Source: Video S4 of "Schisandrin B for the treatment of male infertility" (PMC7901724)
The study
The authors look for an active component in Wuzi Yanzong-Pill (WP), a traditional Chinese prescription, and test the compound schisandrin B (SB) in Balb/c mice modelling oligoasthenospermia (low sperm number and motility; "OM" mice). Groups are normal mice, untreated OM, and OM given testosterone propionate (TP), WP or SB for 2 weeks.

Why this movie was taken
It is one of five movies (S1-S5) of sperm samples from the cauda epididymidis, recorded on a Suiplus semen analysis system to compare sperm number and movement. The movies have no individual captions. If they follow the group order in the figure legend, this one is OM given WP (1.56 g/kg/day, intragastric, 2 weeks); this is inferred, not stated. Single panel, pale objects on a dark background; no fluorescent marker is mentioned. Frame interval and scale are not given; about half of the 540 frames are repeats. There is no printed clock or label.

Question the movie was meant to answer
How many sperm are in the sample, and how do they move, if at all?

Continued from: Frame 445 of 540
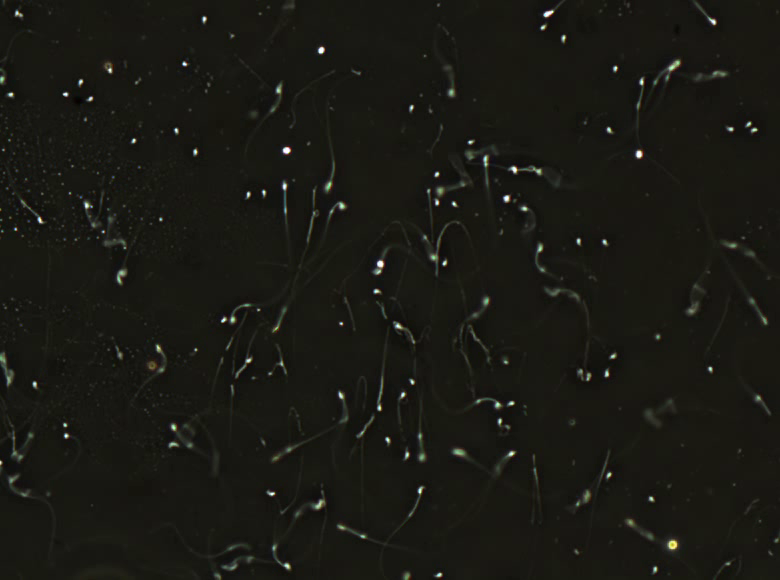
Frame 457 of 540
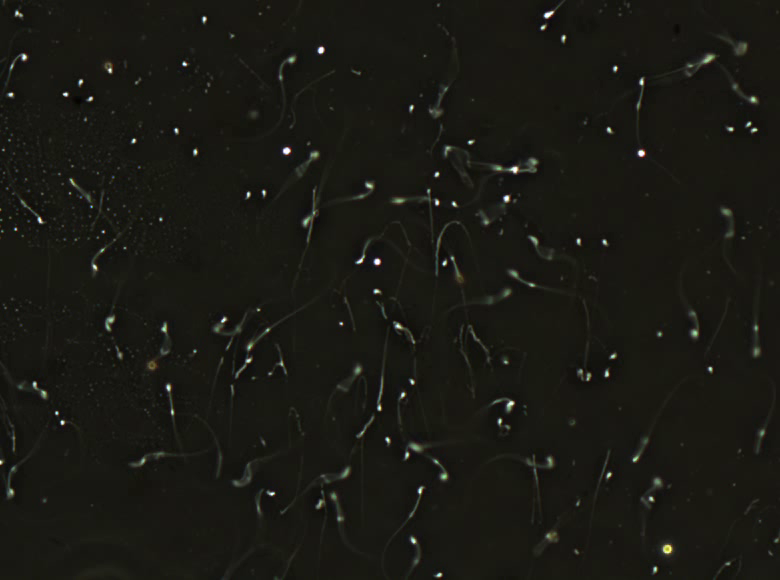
The motile sperm keep beating, and loose contacts keep breaking. The hooked-front sperm that was pressing on the round bright body slides past it to the left with its curve unchanged. The body, nudged only slightly, then stays put, so the sperm had not bound it.

Right of centre, the third sperm veers leftward away from its neighbours. The slower one bends with almost no headway, which supports tethering or drag on the glass. Above it, a slow sperm that pointed upward swings round to the right. Well below them, another cell arches and flattens its front with its head up against a stationary bright body. Its dynein is probably active, and the obstacle or a loose attachment wastes the thrust.

Left of centre, three swimmers part upward, rightward and downward, and the downward one overlaps a straight fixed sperm without shifting it. Another turns right and clears the central hairpins. At the far right, one turns from leftward to upward while its neighbours continue downward, again excluding shared flow. Motility shows no visible decline.

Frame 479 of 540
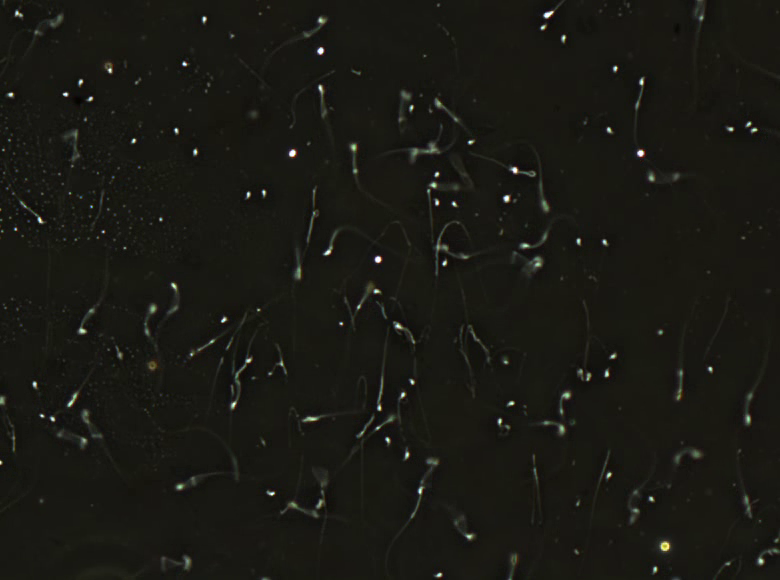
The motile sperm keep powering themselves, and longer tracking separates temporary steering from lasting bias. The far-right sperm that had turned from leftward to upward swings back leftward, so that turn was not a fixed one-sided dynein bias; its axonemal asymmetry or its contact with the surface probably changed. Above the central hairpins, a leftward swimmer turns upward, while the slow sperm farther right, which had swung from upward to rightward, now continues to downward with its tail arching behind. The fixed tails between them keep their shapes.

Right of centre, the cell that arched against the stationary bright body works round it and swims off rightward, so the stall was a blocked path or a loose hold, not a failed motor. The slower sperm above it still bends with little headway, its front swinging from up-left to leftward, which keeps tethering or drag plausible there. Next to it, two sperm overlap; their separation is unresolved.

The hooked-front sperm, now past the round bright body, creeps farther left with its front still curved, again suggesting a stiff front. Motility shows no visible decline.

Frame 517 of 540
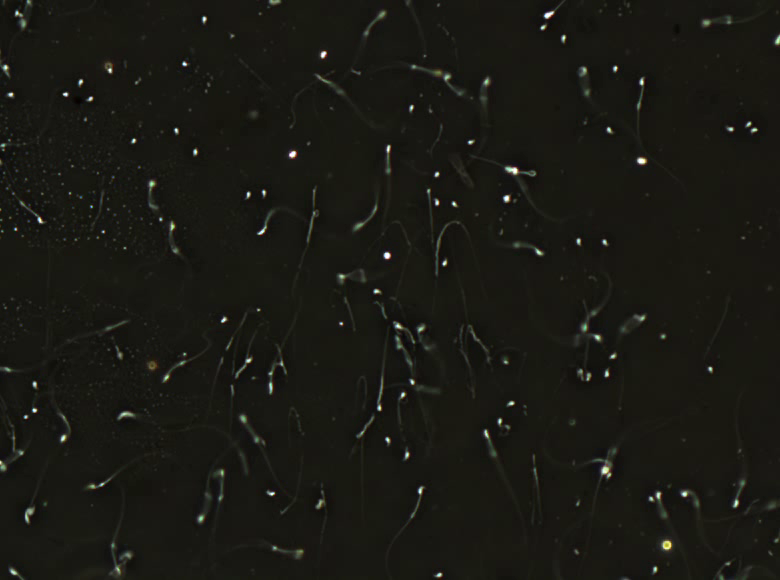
The motile sperm keep powering themselves, and side-by-side swimmers show how unequally they turn beating into speed. Left of centre, two swim upward together with little turning; the one that started behind overtakes its neighbour, covering about twice the distance. Differences in bend size, ATP supply or surface drag could explain this. The hooked-front sperm keeps its curve and creeps steadily left across the straight beaded cell, which stays put, again suggesting a stiff front with thrust from behind.

In the upper right, a swimmer turns from leftward to upward past the straight cell that seemed to end at a round body. The body shifts slightly while the cell's front stays fixed, so they are probably not rigidly joined. The body beside the central hairpins is also nudged rightward as sperm pass.

Right of centre, the overlapping pair separates and swims away downward, but the slow bending sperm stays in its small area, its front swinging from leftward through downward to rightward. Just above it, the cell that had turned downward goes on through leftward to upward, the opposite sense. Their motors are active but yield rotation. Loosely tethered mouse sperm can spin either way, depending on which side lies up (PMC4354980), which would fit. Motility shows no visible decline.

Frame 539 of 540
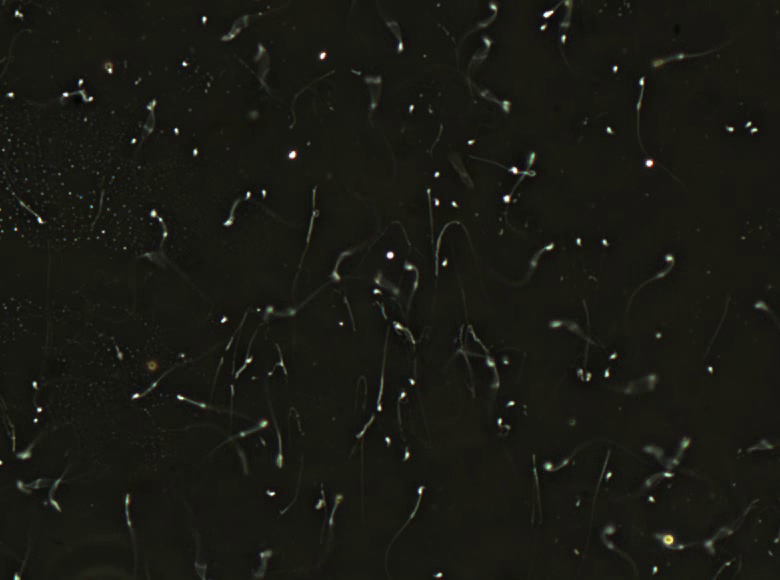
The motile sperm are still swimming under their own power when the movie ends. Right of centre, three swimmers leave the same stationary cell in different directions, one leftward, one up-right and one to the right and downward. The leftward one covers about half as far as the others, so speed still varies between cells. In the lower right, two overlapping sperm part leftward and rightward while the straight immotile sperm beneath them stays put, again arguing against lasting adhesion. The rightward one then joins another tangle, and two swimmers reach the fixed hairpins, both unresolved. The hooked-front sperm still creeps left.

Overall, many sperm can power progression, so their dynein must have ATP. Others stay fixed and are probably dead, stuck or inactive. Motility shows no visible decline, but without scale, timing or the comparison movies, I cannot give a concentration or speed, or attribute this motility to WP.

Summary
Cauda epididymal mouse sperm swim when axonemal dynein uses ATP to slide microtubules, bending the flagellum and pushing the cell head first. Frame 1 could not separate active from fixed tails. By frame 31 there were two populations: swimmers with working motors, and cells that never changed shape or place.

Among swimmers, thrust became distance unequally. Bends to alternate sides, perhaps with rolling, kept some on course (frames 111-179), others turned (287-433), and one low-amplitude cell crept (179-247). Some axonemes mainly rotated the cell: one sperm near the top kept its head in place (345-445), and two right of centre pivoted in opposite senses (457-539). Another stalled against a stationary body, then swam off (441-479). Opposite headings and turns (47, 379) rule out shared flow.

Encounters near the fixed tails generally ended in separation (247, 345, 433-445), without lasting clumping. Motility did not decline: moving cells typically covered about the distance from head to midpiece bead every ten frames, early and late. Frame interval is unknown, so frame numbers cannot become seconds.

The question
The movie answers partly. Movement is clear: many sperm progress head first along straight or curved paths, some bend or pivot with little headway, and a substantial group is immotile (frames 31, 111, 287, 457, 539). By rough count, about 40-45 sperm move in any short interval beside a similar number of fixed tails, so about half the sperm with visible tails are motile. Many small bright bodies may or may not be sperm heads.

That is not a concentration: scale and chamber depth are missing, overlaps hide cells, and swimmers turn over. True speed and beat frequency are also unavailable. Movie S2, with the same frame size and similar-looking sperm, holds fewer than half as many moving cells; S1 and S5 hold more. If the files follow the group order, S2 would be untreated OM and this sample would look better, but identities, dilution and scale are unconfirmed and each group has one field, so no treatment effect can be claimed.

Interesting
1. Fixed hairpin tails, some other tails beaded (frames 1-539). Many swimmers carry a similar bead behind the head, so the bead alone does not stop a sperm; it may mark the midpiece's end or a droplet. Folding could reflect a weak midpiece-principal piece junction (as in Cabs1-null mice, with abnormal annuli, PMC7827751), or osmotic or handling damage. I am confident the folds are fixed, but unsure of the cause. Viability staining, annulus (SEPT4) labelling, electron microscopy and an osmolality series would test this.

2. One hooked-front sperm glides leftward keeping its curve (about frames 259-539), at roughly 60% of the typical swimmer's speed, even while pushing a round body aside (429-450). Its front may be stiff while the tail behind supplies thrust. Confidence is high for the persistent curve, low for the mechanism. High-speed flagellar tracing, with calcium imaging or demembranated, ATP-reactivated sperm, could separate structural stiffness from regulated dynein bias.

3. Two slow neighbours pivot with little headway. One turns counterclockwise through more than a full circle (379-539); the other turns counterclockwise until about frame 441, then clockwise through a full circle. In other work, loosely tethered mouse sperm spin in a direction set by which side lies up, and rolling reverses it (PMC4354980). Confidence is high for the rotations, low for tethering or rolling as the cause. A motility score would underestimate such working axonemes. Coated versus uncoated chambers, and head orientation at higher magnification, would test it.

